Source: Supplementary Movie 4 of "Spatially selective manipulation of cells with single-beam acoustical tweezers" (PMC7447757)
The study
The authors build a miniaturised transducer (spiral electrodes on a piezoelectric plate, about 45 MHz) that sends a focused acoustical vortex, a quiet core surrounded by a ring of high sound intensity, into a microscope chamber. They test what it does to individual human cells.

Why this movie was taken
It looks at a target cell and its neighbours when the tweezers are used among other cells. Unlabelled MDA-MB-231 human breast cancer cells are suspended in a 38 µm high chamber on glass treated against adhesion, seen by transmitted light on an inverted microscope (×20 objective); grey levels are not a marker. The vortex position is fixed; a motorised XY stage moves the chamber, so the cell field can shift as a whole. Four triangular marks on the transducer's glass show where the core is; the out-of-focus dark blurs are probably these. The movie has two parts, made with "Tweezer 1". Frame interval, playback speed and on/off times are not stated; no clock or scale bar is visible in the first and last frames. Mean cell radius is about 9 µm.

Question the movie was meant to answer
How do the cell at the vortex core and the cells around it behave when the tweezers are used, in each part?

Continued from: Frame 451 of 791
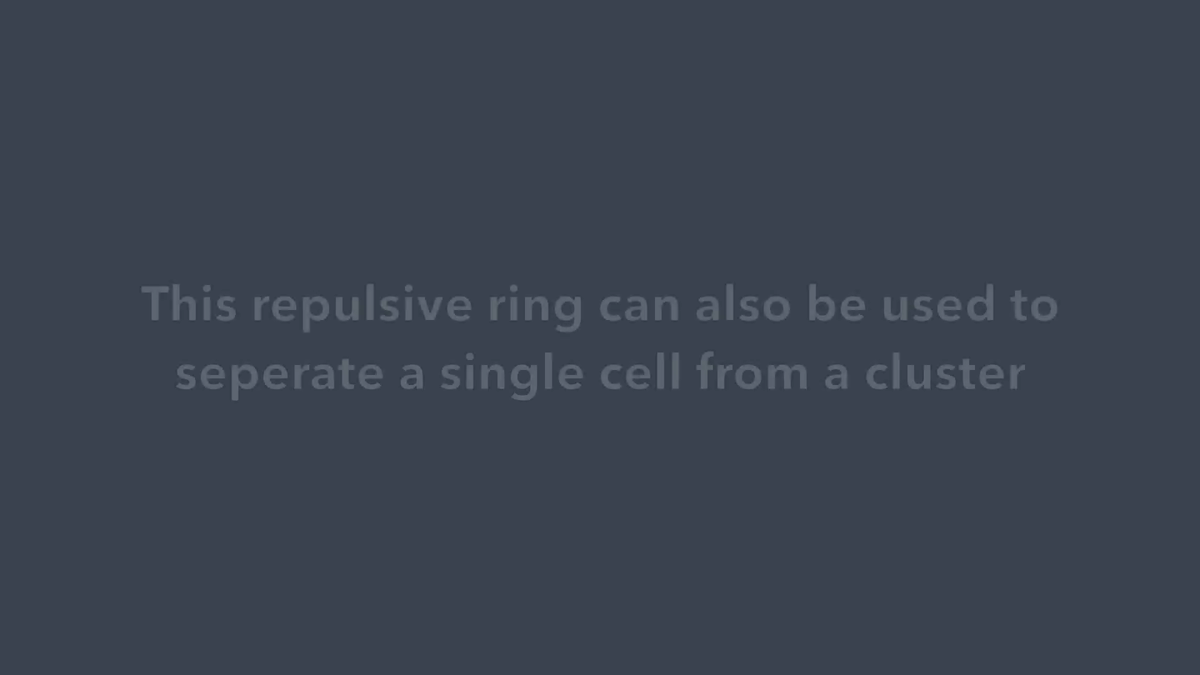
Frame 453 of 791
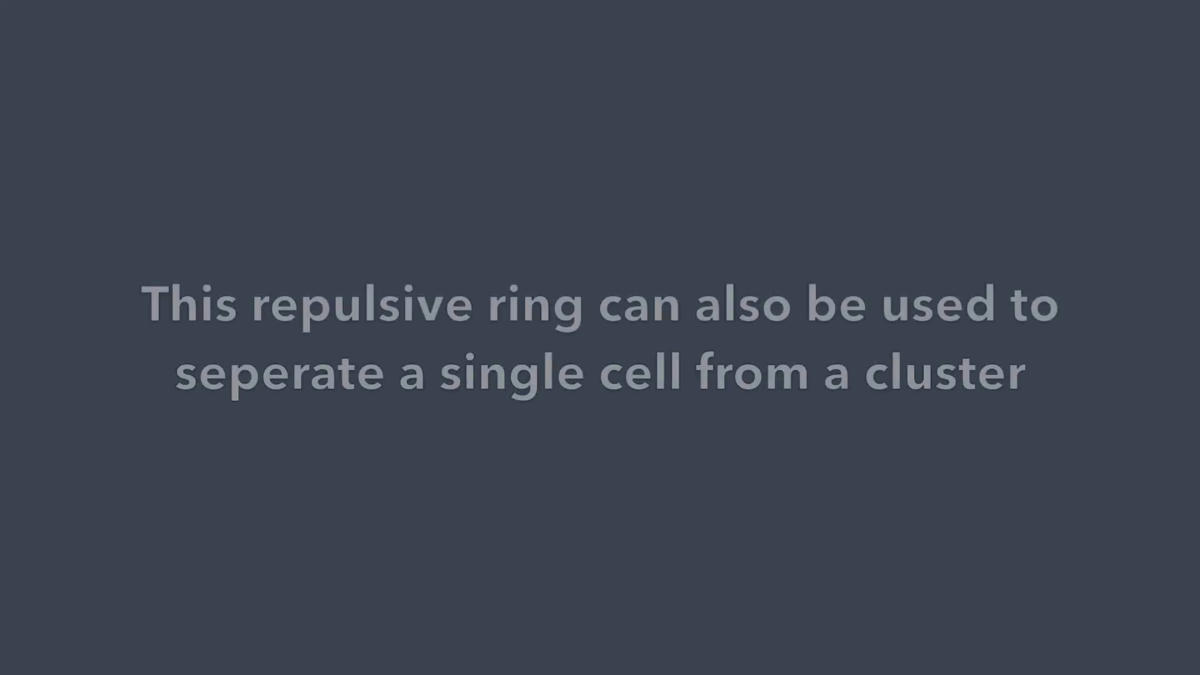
The cells are still out of view: the same title card simply fades in, so this interval says nothing new about the trap, the ring or the strength of cell–cell contacts. The claim that the ring can part a single cell from a cluster remains the authors' statement until cells reappear. Because the movie is cut here, the next cells may come from another field or moment, and neither the first target's fate nor the state of the sound can be carried across the gap.

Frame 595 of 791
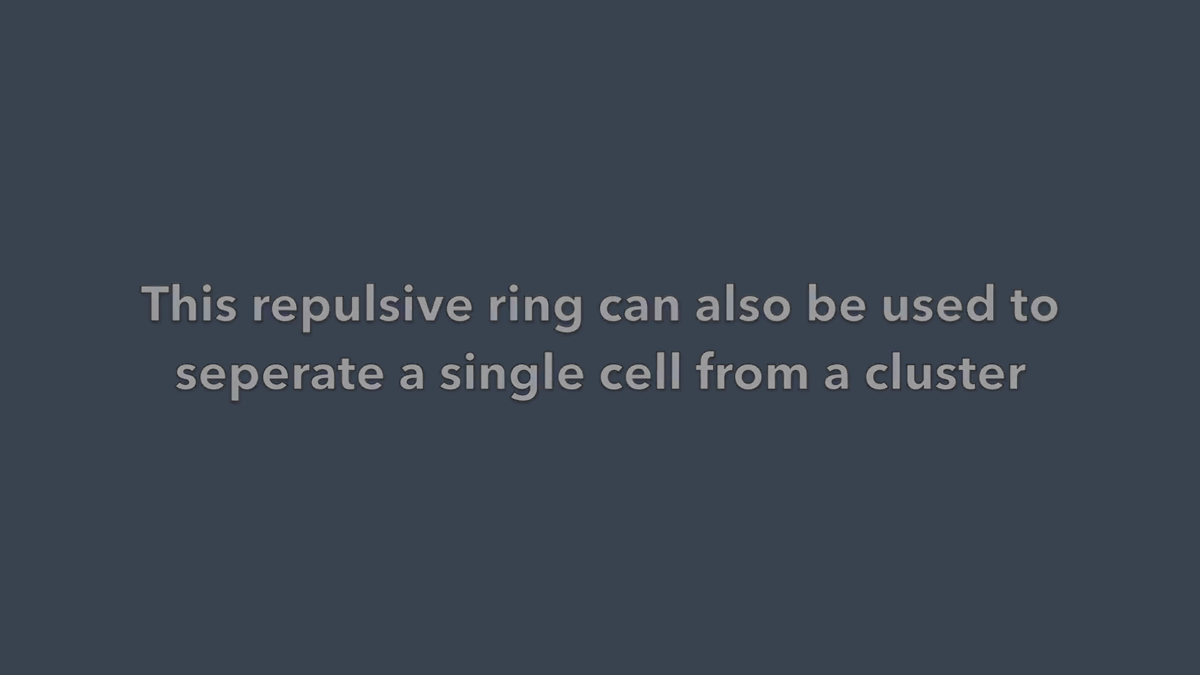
The cells stay out of view throughout: the same title card holds and then begins to fade, so this stretch neither tests the trap and ring nor shows any contact between cells giving way. The length of the card is editing, not waiting time in the experiment, so no rate of separation can be read across it.

When cells return, the first thing to establish is how the cluster sits relative to the marks, since only a ring passing between a core cell and its partners would pull on their contacts. A second check is whether the cells truly adhere: on anti-adhesive glass, settled cells can lie side by side without bonding, and these would part with little resistance. A bonded pair should instead turn or stretch together before letting go.

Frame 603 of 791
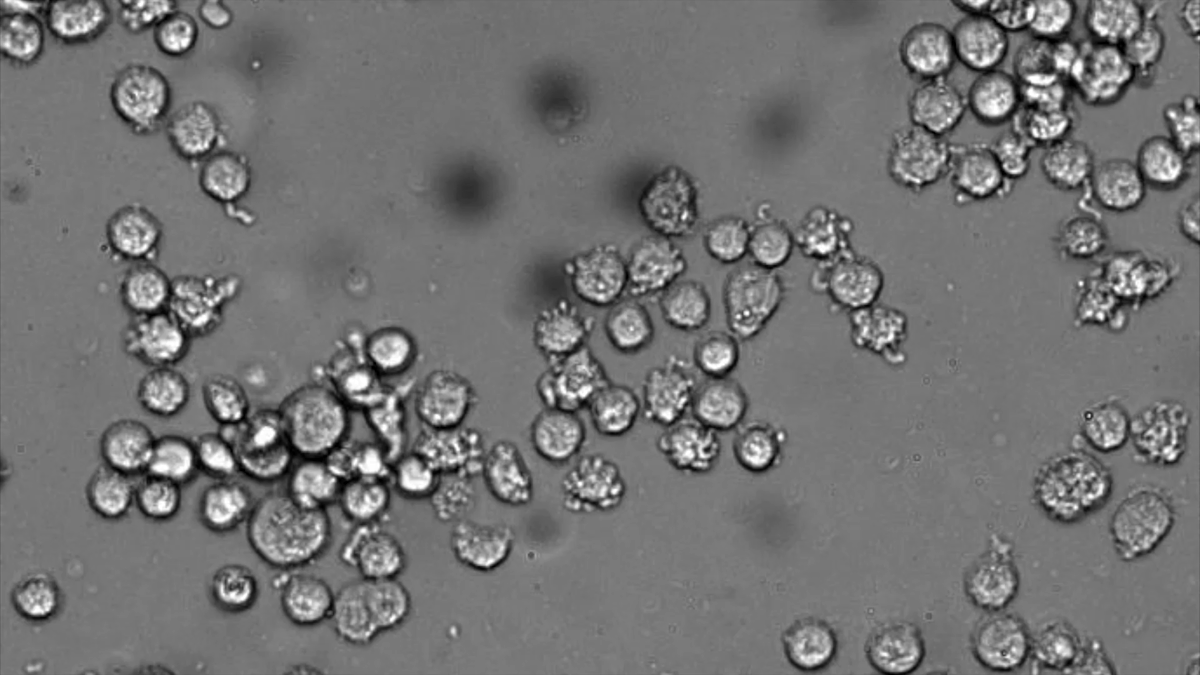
The second part opens with a different arrangement of cells around an apparently empty core, so neither trapping nor separation can be judged yet. Four dark blurs, two partly hidden by cells, frame clear medium. The nearest cells are the edge of a loose cluster: a dark, bleb-bearing cell over one mark, and a round, blebbing cell beside another, each about two cell diameters from the presumed centre. Either could become the target if the stage brings it inward, but a single view cannot show whether the sound is on.

The cluster looks weakly joined. Some cells touch over small areas, the bleb-bearing cell barely meets the one below it, and several neighbours have visible gaps. This suits rounded cells on anti-adhesive glass, though touching does not prove adhesion. The larger aggregate beyond it is denser, with overlapping cells at different heights, so its cells may be more firmly joined or simply piled up. Blebbing is again common, and cannot be blamed on sound.

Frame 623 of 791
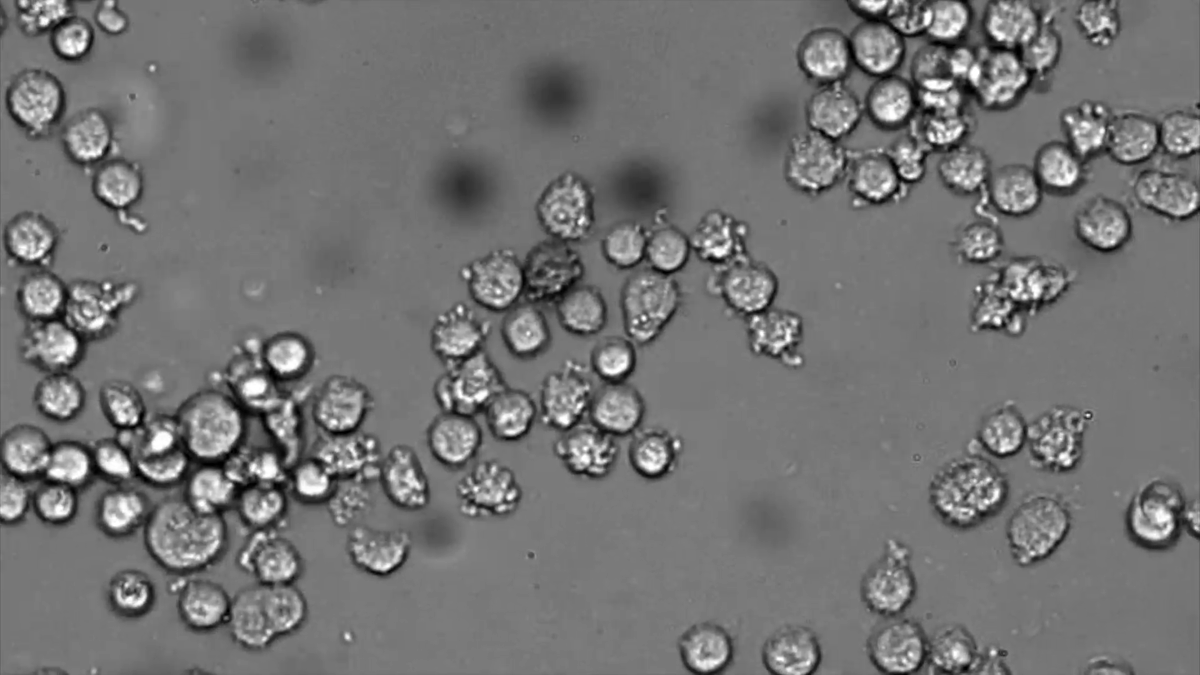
The bleb-bearing cell at the cluster's edge has become the likely target: the stage brings it from about two cell diameters away to within about a third of a diameter of the presumed core, then stops. This looks like delivery, not capture. The target, its loose cluster and both distant aggregates travel together with their spacing unchanged, and no cell lags, turns or moves outward. Nor do vesicle-sized bodies visibly circulate. Once the stage stops, the target does not recoil to the centre. Given the first part's responses, the sound is probably off or too weak, though contacts holding the target cannot be excluded.

The target still barely touches the cell below, so the ring would probably act near that contact. Shared passive transport does not test adhesion, because settled cells would also move together.

The target's darkness in my last note was the mark's shadow: it brightens on leaving, while its neighbour darkens over another mark.

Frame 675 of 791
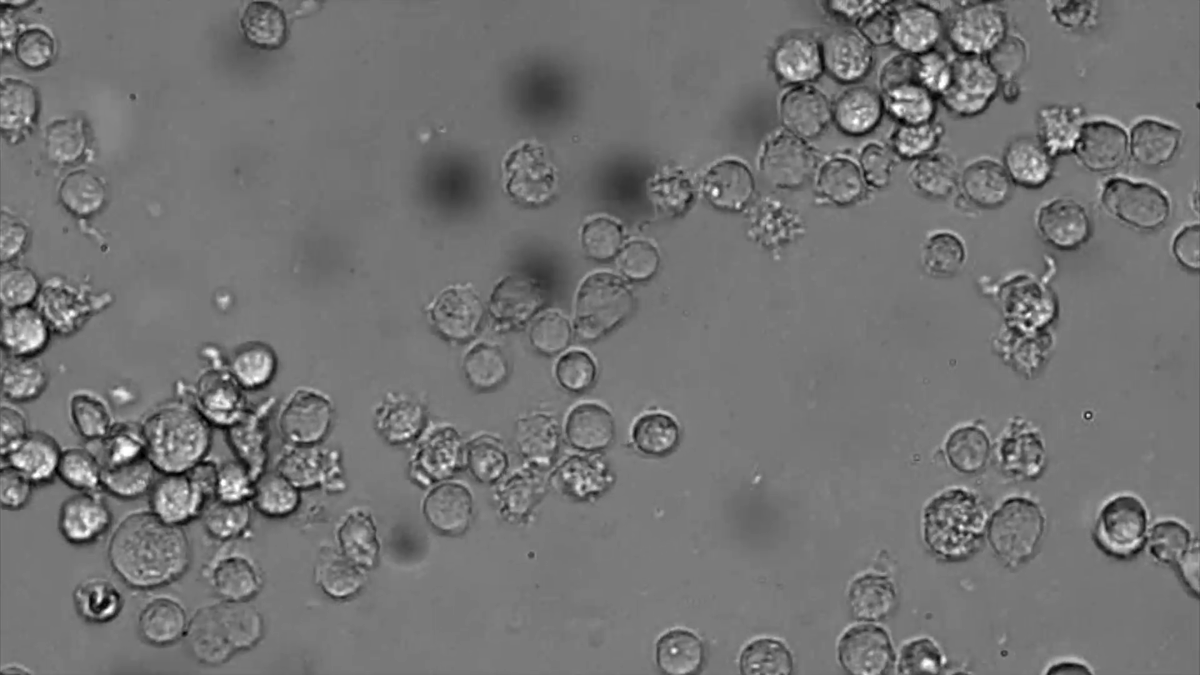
The sound has probably come on: nothing moves relative to the field until about frame 633, then the target is drawn into the core and parts from its cluster. It travels about two-thirds of a diameter against its neighbours' motion, gradually over a dozen frames or so, and then stays near the centre despite a small stage drift. It hardly spins, unlike the first target, so the drive may be weaker or the cell harder to turn. Its slight contact with the cell below opens into about a cell-wide gap, with no visible tether or stretching, so any adhesion there was weak. This supports my reading that the sound was off during delivery.

The cluster breaks into subgroups, and the cells farther out move most. Those within about two diameters shift outward by under half a diameter. The lower group, three to five diameters away, moves off by a diameter or more, mostly in the first frames. A chain of three swings one to two diameters counterclockwise around the core, later and somewhat inward, to approach the upper aggregate. A purely repulsive first ring would not do this; streaming, with weaker outer rings, fits better. Beyond about eight diameters the cells hardly move, and distant aggregates hold together. Later smoothing reflects focus, so bleb loss cannot be inferred.

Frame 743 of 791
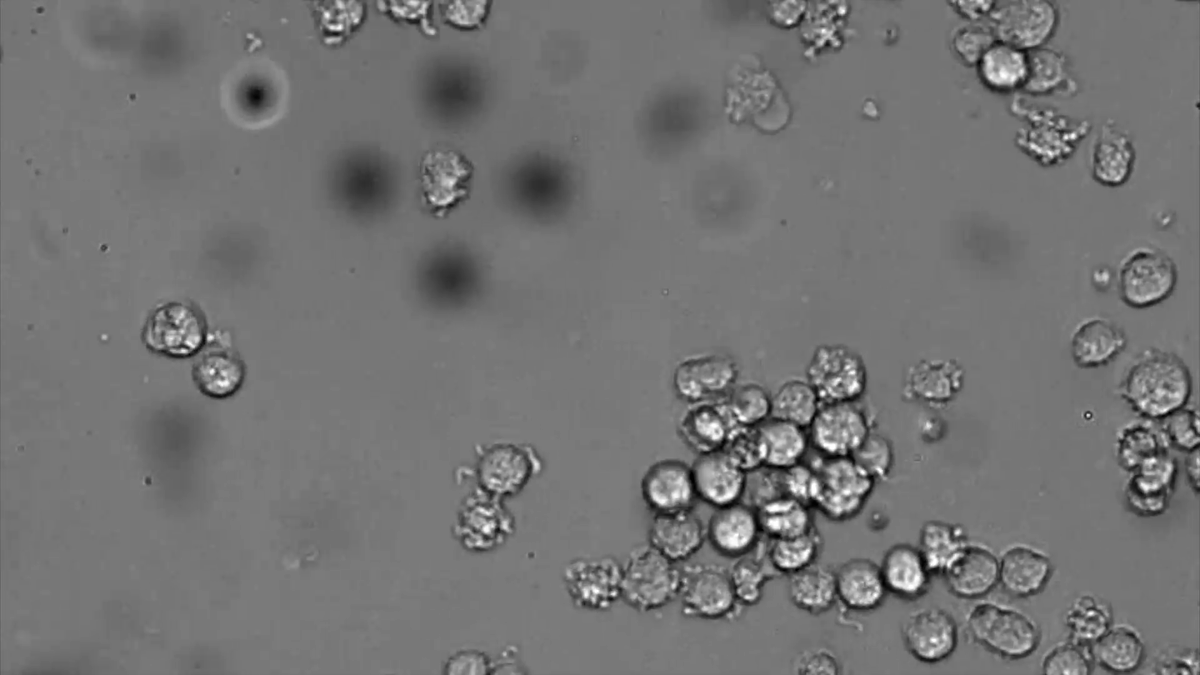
The trap now carries its target well clear of the former neighbours, completing the separation. The field passes by about eight cell diameters, and during its fastest stretch the target yields roughly half a diameter downstream, then recoils to near the core centre as the field slows: drag briefly displaces it and the inward force wins. Target and marks also share a sideways shift, so that is not slippage. Right after this recoil, around frame 701, the target begins to spin counterclockwise and makes more than a full turn, so its changing outline is largely rotation. The change from holding without spin to holding with spin suggests stronger sound or a cell freed to turn, but neither is reported.

Two of the three chain cells, a round one and its blebbing neighbour, break off the upper aggregate they had only just reached, yet stay together; the third remains with the aggregate, which is otherwise intact. Relative to the field, the pair lags toward the core and slips sideways, so simple repulsion cannot explain it. Streaming or weaker outer rings are possible. The rest of the loose cluster keeps its shape as it leaves, so the strong effect is local.

On the far side, two cells joined by a thin strand turn and close up, probably in flow; active shortening cannot be shown.

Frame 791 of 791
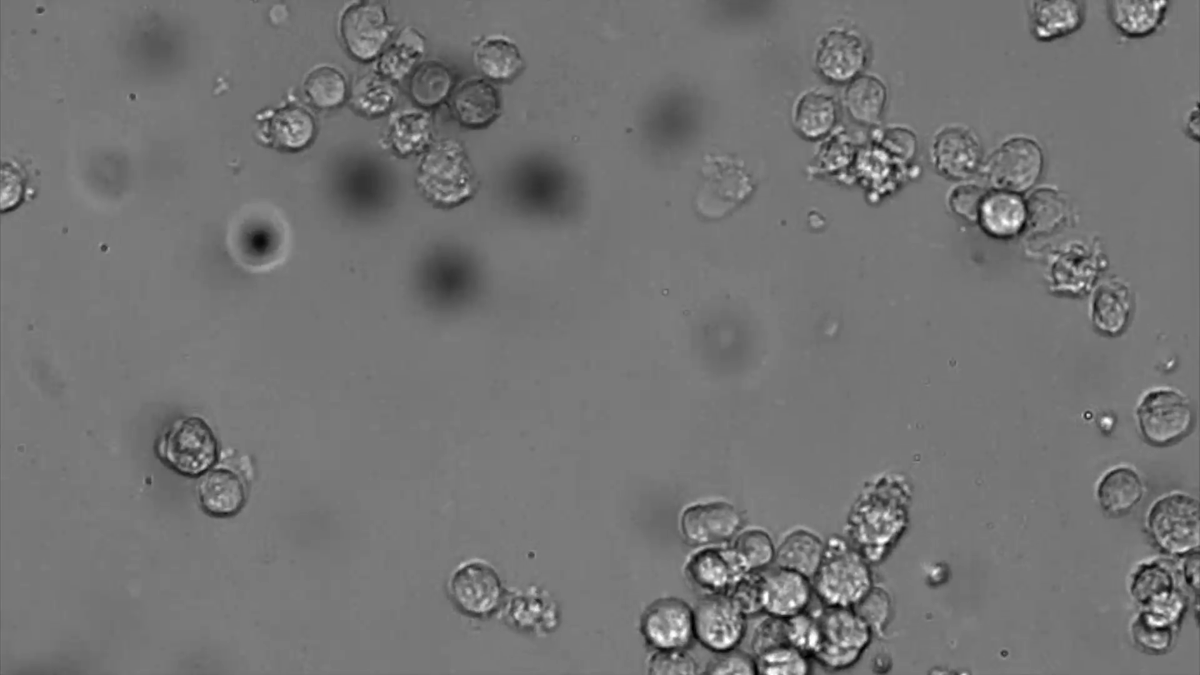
The trap still holds its target near the core at the end of the movie, but the ring proves a leaky barrier to a new cluster. The field moves down by almost three cell diameters while the target stays within about a quarter of a diameter. Its spin nearly stops when the field pauses, though it is still held when the field moves again, so spinning and trapping can be separated. The incoming cluster first lags outside the marks, by up to almost a diameter, which fits ring repulsion. As the field speeds up, one flank stays about a diameter behind, while the cell at the other slides about a diameter outward and slightly counterclockwise. The blebbing cell between them is carried inward: its thin tail meets the target around frame 783, as the target shifts slightly toward it, and the two bodies then press together until the end. This is the contact the opening card says the ring prevents, although touching is not proof of lasting adhesion. Drag and pushing by linked neighbours may overcome the ring, so selectivity depends on crowding and stage speed.

The detached pair turns about a quarter turn, also counterclockwise, and stays joined. Much farther away, a lone blebbing cell meets a blebbing cell on the aggregate, which swings out to form a short arm. Flow or weak acoustic attraction could bring them together; adhesion is not shown. No release or viability test follows, so harm remains unjudged.

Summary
Sound pushes a rounded MDA-MB-231 cell into the vortex's quiet core and holds it there, while drag carries its neighbours past. In part one, the core appears empty at frame 255. The stage delivers a bleb-bearing cell, which is caught around frame 279 and stays trapped to frame 449 while the field moves in several directions. Once caught, it spins counterclockwise, on and off, and vesicle-sized bodies circle it the same way, some attached to it and some free in the fluid. Just before frame 393 the cell recoils toward the centre even while the field still moves the other way, showing the restoring force. Passing groups lag, turn or shift outward, most clearly by frame 449.

A title card fills frames 451–595. In part two, the stage delivers a cluster's edge cell to the core (603–623), probably with the sound off. From about frame 633 the cell is drawn into the core over a dozen frames or so and its cluster breaks up, with the largest shifts three to five cell diameters away. It stays trapped through frame 743, spinning only from about frame 701. From about frame 783 a cell from a new cluster touches it. All these movements look passive, with no sign of migration.

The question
The movie answers this partly. Trapping of the core cell is clear in both parts: the target stays near the core while most of the field passes (279–449 and 675–791). Separation from a loose cluster is also clear (633–675), but the parted contact was slight, so strong adhesion was not tested.

The neighbours' response is less simple. A nearby aggregate is pushed outward against the circulation (393–449), the best evidence for a repulsive ring. In part two, however, cells several diameters out swing counterclockwise, and some move inward, so streaming or outer rings also act. The ring is not a complete barrier: the opening card promises movement without coalescence, yet a cell reaches the target by frame 791. Before about frame 633 the cells of part two keep their places relative to each other, a useful internal no-sound comparison if the sound was indeed off. Unmarked sound on/off times and power, and the absence of release or viability tests, limit the answer.

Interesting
1. Cell contacts differ in strength. The target's contact opens without a visible tether (633–675), and a pair leaves an aggregate but stays joined (675–791). Some cells may adhere while others merely touch. I am moderately sure they differ, but not why. Test: repeat with calibrated force, calcium removal or cadherin blocking.

2. The trapped cell spins, but not always. The first target turns from capture on, with pauses; the second is held for some 60 frames with almost no spin, then turns, then almost stops (633–791). Free bodies can circle while the cell does not turn (341–345). I am sure of the spin and its direction, less of its cause: torque from the vortex, drag from streaming, changes in power or contact with the glass. Test: track beads of several sizes, record the power, and reverse the vortex's handedness.

3. Many cells bleb while others nearby stay smooth, including before capture (255, 603). This could reflect actomyosin contractility after detachment, or early death. I am sure of the difference, unsure of the cause; focus changes prevent judging any effect of sound. Test: annexin V and a viability dye, with myosin inhibition, comparing trapped and untrapped cells over hours.

